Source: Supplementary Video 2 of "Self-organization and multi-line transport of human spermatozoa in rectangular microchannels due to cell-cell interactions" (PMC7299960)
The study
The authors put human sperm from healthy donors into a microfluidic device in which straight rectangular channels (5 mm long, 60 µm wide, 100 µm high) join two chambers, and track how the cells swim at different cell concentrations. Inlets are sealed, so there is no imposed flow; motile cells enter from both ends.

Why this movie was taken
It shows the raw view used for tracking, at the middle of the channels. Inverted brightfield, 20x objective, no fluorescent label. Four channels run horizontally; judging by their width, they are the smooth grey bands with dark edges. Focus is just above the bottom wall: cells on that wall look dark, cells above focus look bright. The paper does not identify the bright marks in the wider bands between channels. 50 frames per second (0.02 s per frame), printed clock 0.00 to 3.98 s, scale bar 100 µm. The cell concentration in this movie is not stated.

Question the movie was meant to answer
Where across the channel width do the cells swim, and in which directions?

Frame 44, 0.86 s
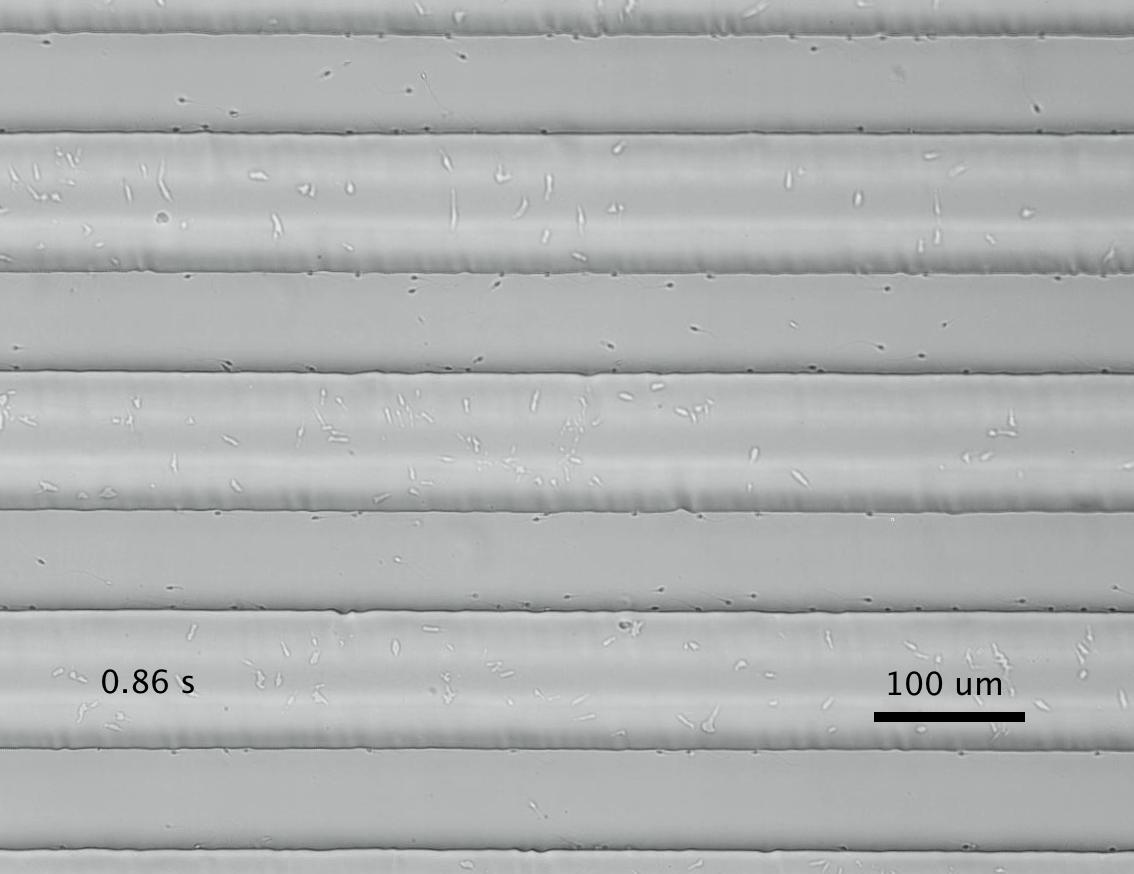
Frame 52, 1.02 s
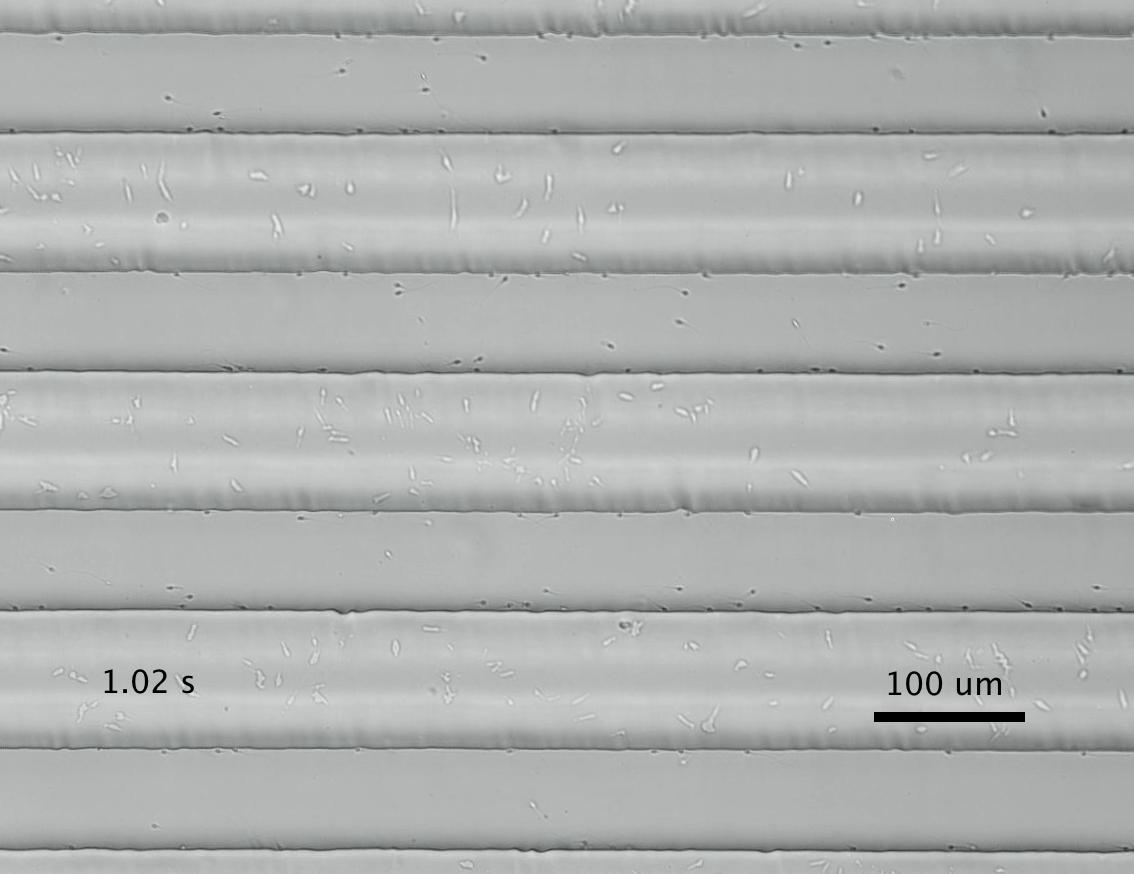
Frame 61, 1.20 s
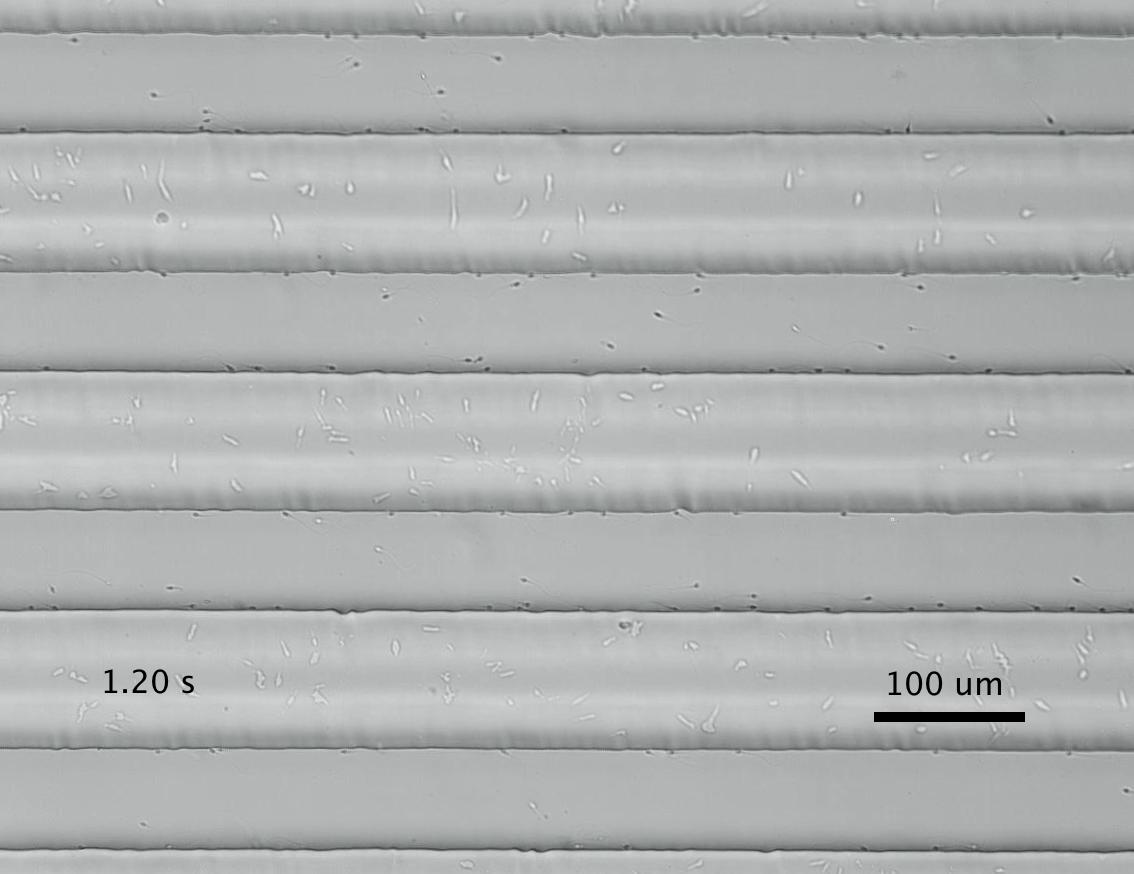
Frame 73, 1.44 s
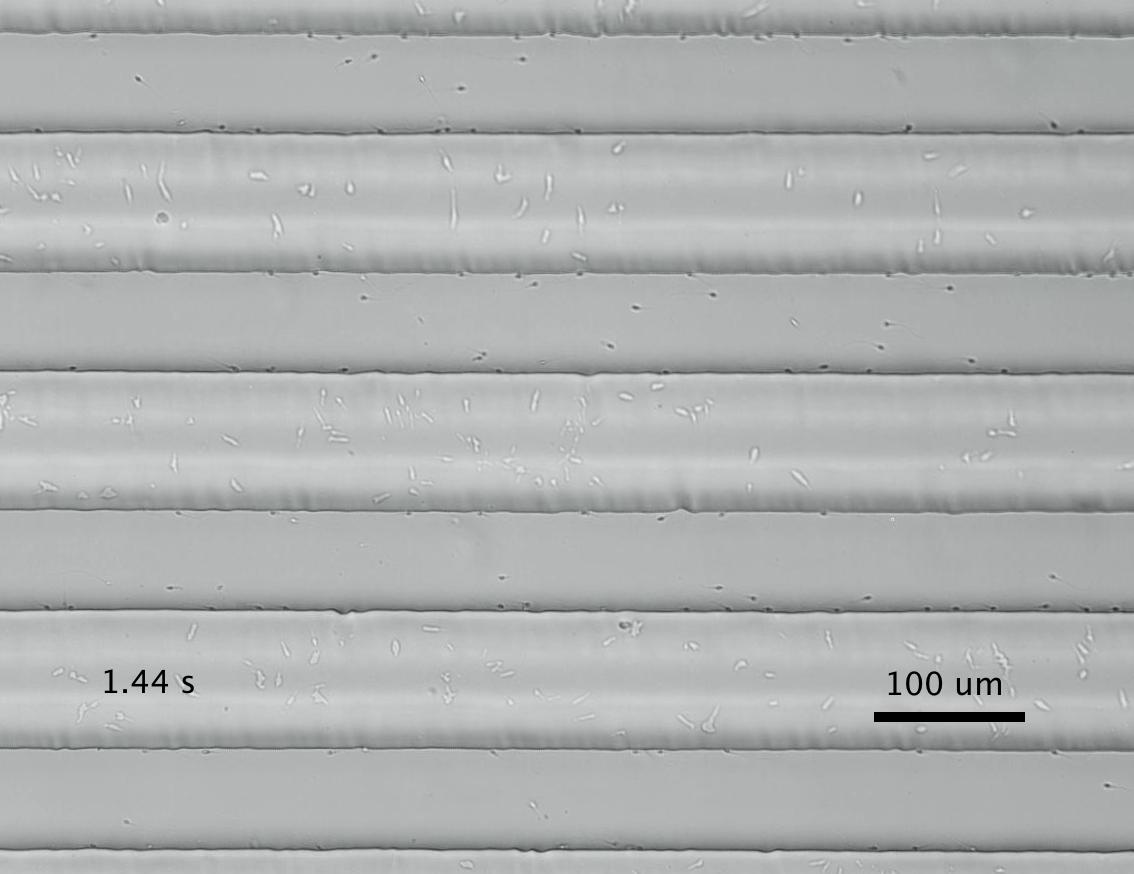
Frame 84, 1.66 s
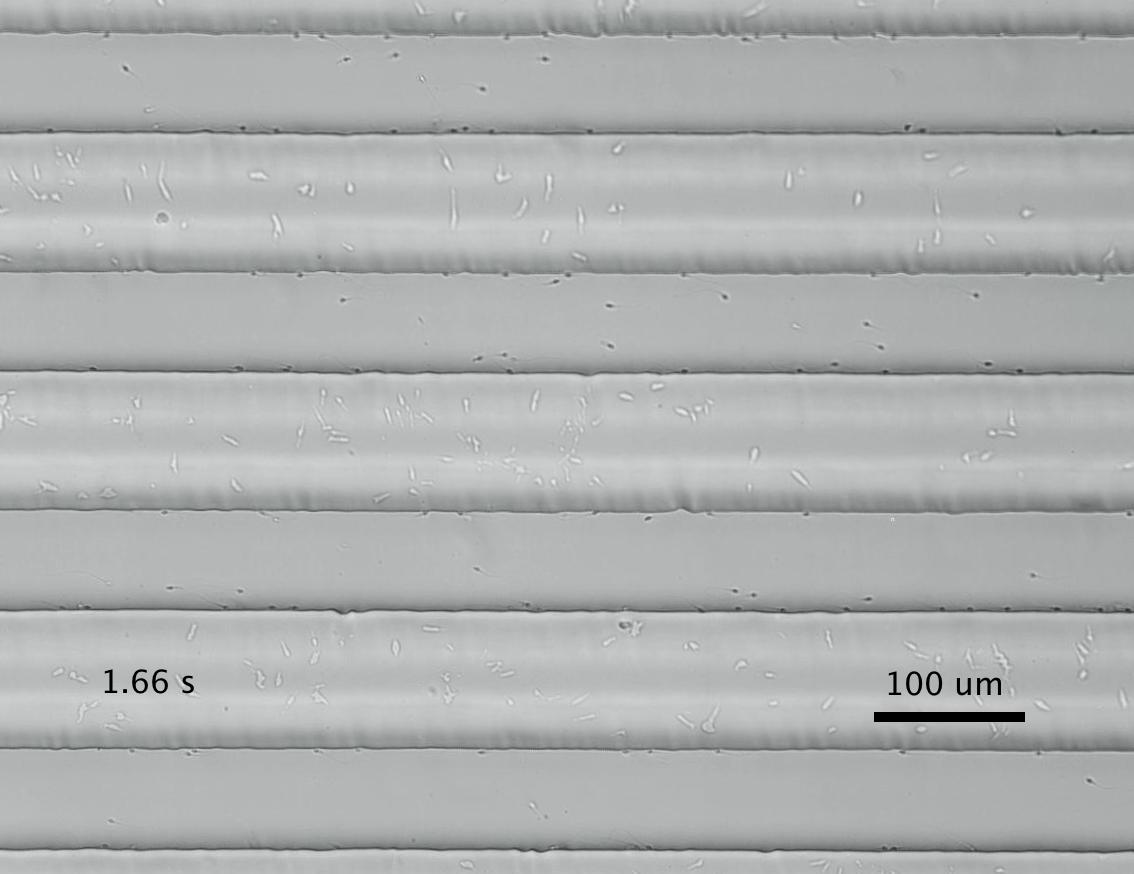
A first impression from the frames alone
A correct-lane sperm drifts off the wall and arcs back to the same wall without touching anything. Followed by eye through the close-ups, this leftward sperm moves inward from about 10-15 µm to about 22-23 µm off the upper wall near 2.2-2.4 s. It then bends smoothly to its own right and is about 7 µm from the same wall at the end. Its course turns roughly 20° in about 2 s at about 60 µm/s, giving an estimated turning radius of a few hundred micrometres. The notes leave this cell at the pair's separation; its return is new. Inference: one turning sense has opposite effects on the two kinds of leaver. A cell that had the wall on its right is steered back, and a cell that had it on its left is steered away. This would stabilise lanes without any sensing of the wall. A radius near 400 µm predicts that correct-lane cells leaving a 60 µm channel's wall at less than about 30° should return to it.

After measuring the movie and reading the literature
A sperm swings out and returns to its wall
One sperm swimming beside a channel wall moved about 12 µm further out, bent to its right and came back, but this single path cannot tell a built-in turning habit from ordinary random steering, and the proposed lane rule did not hold up when tested.

The test that matters most came out against the lane rule: leavers from the two lanes bend back toward their own wall about equally often. Scored over a fixed 30 frames, 15 of 23 cells with the wall on their right did so and 22 of 30 with it on their left; over 50 frames, 8 of 13 and 14 of 24. My first count, 12 of 15 against 13 of 25, ended each episode at the return and so favoured bends toward the wall. Completed returns do not differ either, 4 of 30 against 3 of 37, with most tracks lost.

The single event is real. Human sperm here mostly hold the corner on their right (16387 corner positions against 1778). One leftward sperm in the second channel, followed in all 200 frames, goes from 12 µm off the upper wall at frame 44 to about 24 µm at frame 115 and back to 8 µm at frame 200, at about 62 µm/s. Its heading changes from about 9 deg outward to 11-14 deg inward. It did not swap with its neighbour, which rose out of focus and went back to the wall.

The description needs narrowing. The cell is never seen on the wall. It moves out beside another sperm 5-10 µm away, so its departure was not unprovoked. Only the turn was made with almost nothing in focus within 20 µm (frames 86-145), and a wall cell is close again by the end.

The cause is untested. A right-turning cell, one of the two kinds described by the source paper, would come back like this, and the paper's paths beyond the channel end curve by similar amounts. But the turn falls mostly within 1.2 s; a steady circle of 300-400 µm would give half the swing. Interior cells change heading by an SD of 12.7 deg in 1 s (19 windows), enough for chance to explain one such turn if steering is diffusive.

One turning sense for all cells does not fit: interior paths bend both ways in all three movies (15 right and 8 left here), and a wrong-lane sperm in the same channel makes the mirror movement. The paper's mixture of left- and right-turning cells fits better.

The nearest opened work is the source paper, then E. coli lanes, where clockwise swimming favours the right wall. What is left as new is one described path. My searches of open papers found no report of such returns in sperm channels.

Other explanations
1. Ordinary random steering, about 40%. For: heading changes over 1 s of interior cells in this movie have SD 12.7 deg (n=19 windows, not excluding this cell), about 21 deg over 2.7 s if diffusive, the size of this turn. Against: only 5 windows of 2 s exist (SD 12.6 deg), so the diffusive scaling is not shown. 
2. Interaction: push from the partner, then attraction to the wall or to the wall cell, about 12%. For: the partner is 5-10 µm away at departure; a wall cell is within 19 µm from frame 146; leavers of both lanes bend to their own wall in most fixed windows. Against: the turn begins at about frame 93, about 0.5 s after separation and 20-23 µm from the wall. 
3. Identity swap or tracking error, about 3%: 200/200 detections, no gap, seen in the montage. 
4. The reader's rule that one turning sense keeps correct-lane cells and expels wrong-lane ones: not supported. Interior arcs have both signs (right/left: main 15/8, MOESM2 2/3, MOESM4 60/57). A wrong-lane rightward sperm (track 97, frames 1-131, checked by eye) moves from 16 to 9 µm, out to 16 and back to 10 µm, the mirror movement. In favour of the rule, one wrong-lane leaver (track 95) does curve right and away.

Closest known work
Nearest opened: PMC7299960, the source (read in full). Same: turning modes, lane preference, curved free paths. Different: it has two turning senses, and shows no in-channel return. Left as new: one described out-and-back path. 
PMC13078776 (opened, passages): E. coli in lanes; clockwise surface swimming favours the right sidewall, and running cells steered off a wall escape by circling; circle radius compared with lane width. This is the reader's mechanism in bacteria, with a radius near 10 µm and one handedness. It cites DiLuzio 2005, which I did not open. 
PMC8387022 (opened, passages): bovine sperm; flagellar asymmetry sets path curvature, and rolling keeps cells progressive along walls; no lane return in the passages read. 
PMC4876399 (opened by keyword only): bull sperm gather in corners; the keywords found no turning or departure analysis. 
PMC5680276 (abstract only): human sperm steer by beat asymmetry.

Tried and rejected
Swap with the partner: rejected. Constant curvature: poor match. Correct-lane bias: 12/15 alone gives binomial p 0.035, but it depends on ending each episode at the return, which favours bends toward the wall, and it weakens or vanishes in other settings: R/L toward own wall 13/15 v 14/24, 11/14 v 13/26, 16/24 v 17/31 (variable windows); 15/23 v 22/30, 8/13 v 14/24, 17/20 v 19/26, 10/19 v 24/34 (fixed windows); Fisher p 0.08 to 1.0. My earlier p of 0.056 compared unlike counts and my wrong-lane total of 36 was a miscount of 37; both are corrected here. 
Limits: 14 of the 15 correct-lane cases come from the dense movie, where automatic tracks break and may swap. The other tests needed, repeat in wider channels and longer records with departure angle and fate for each cell, cannot be run on these 4 s movies. Scale-bar detection failed.

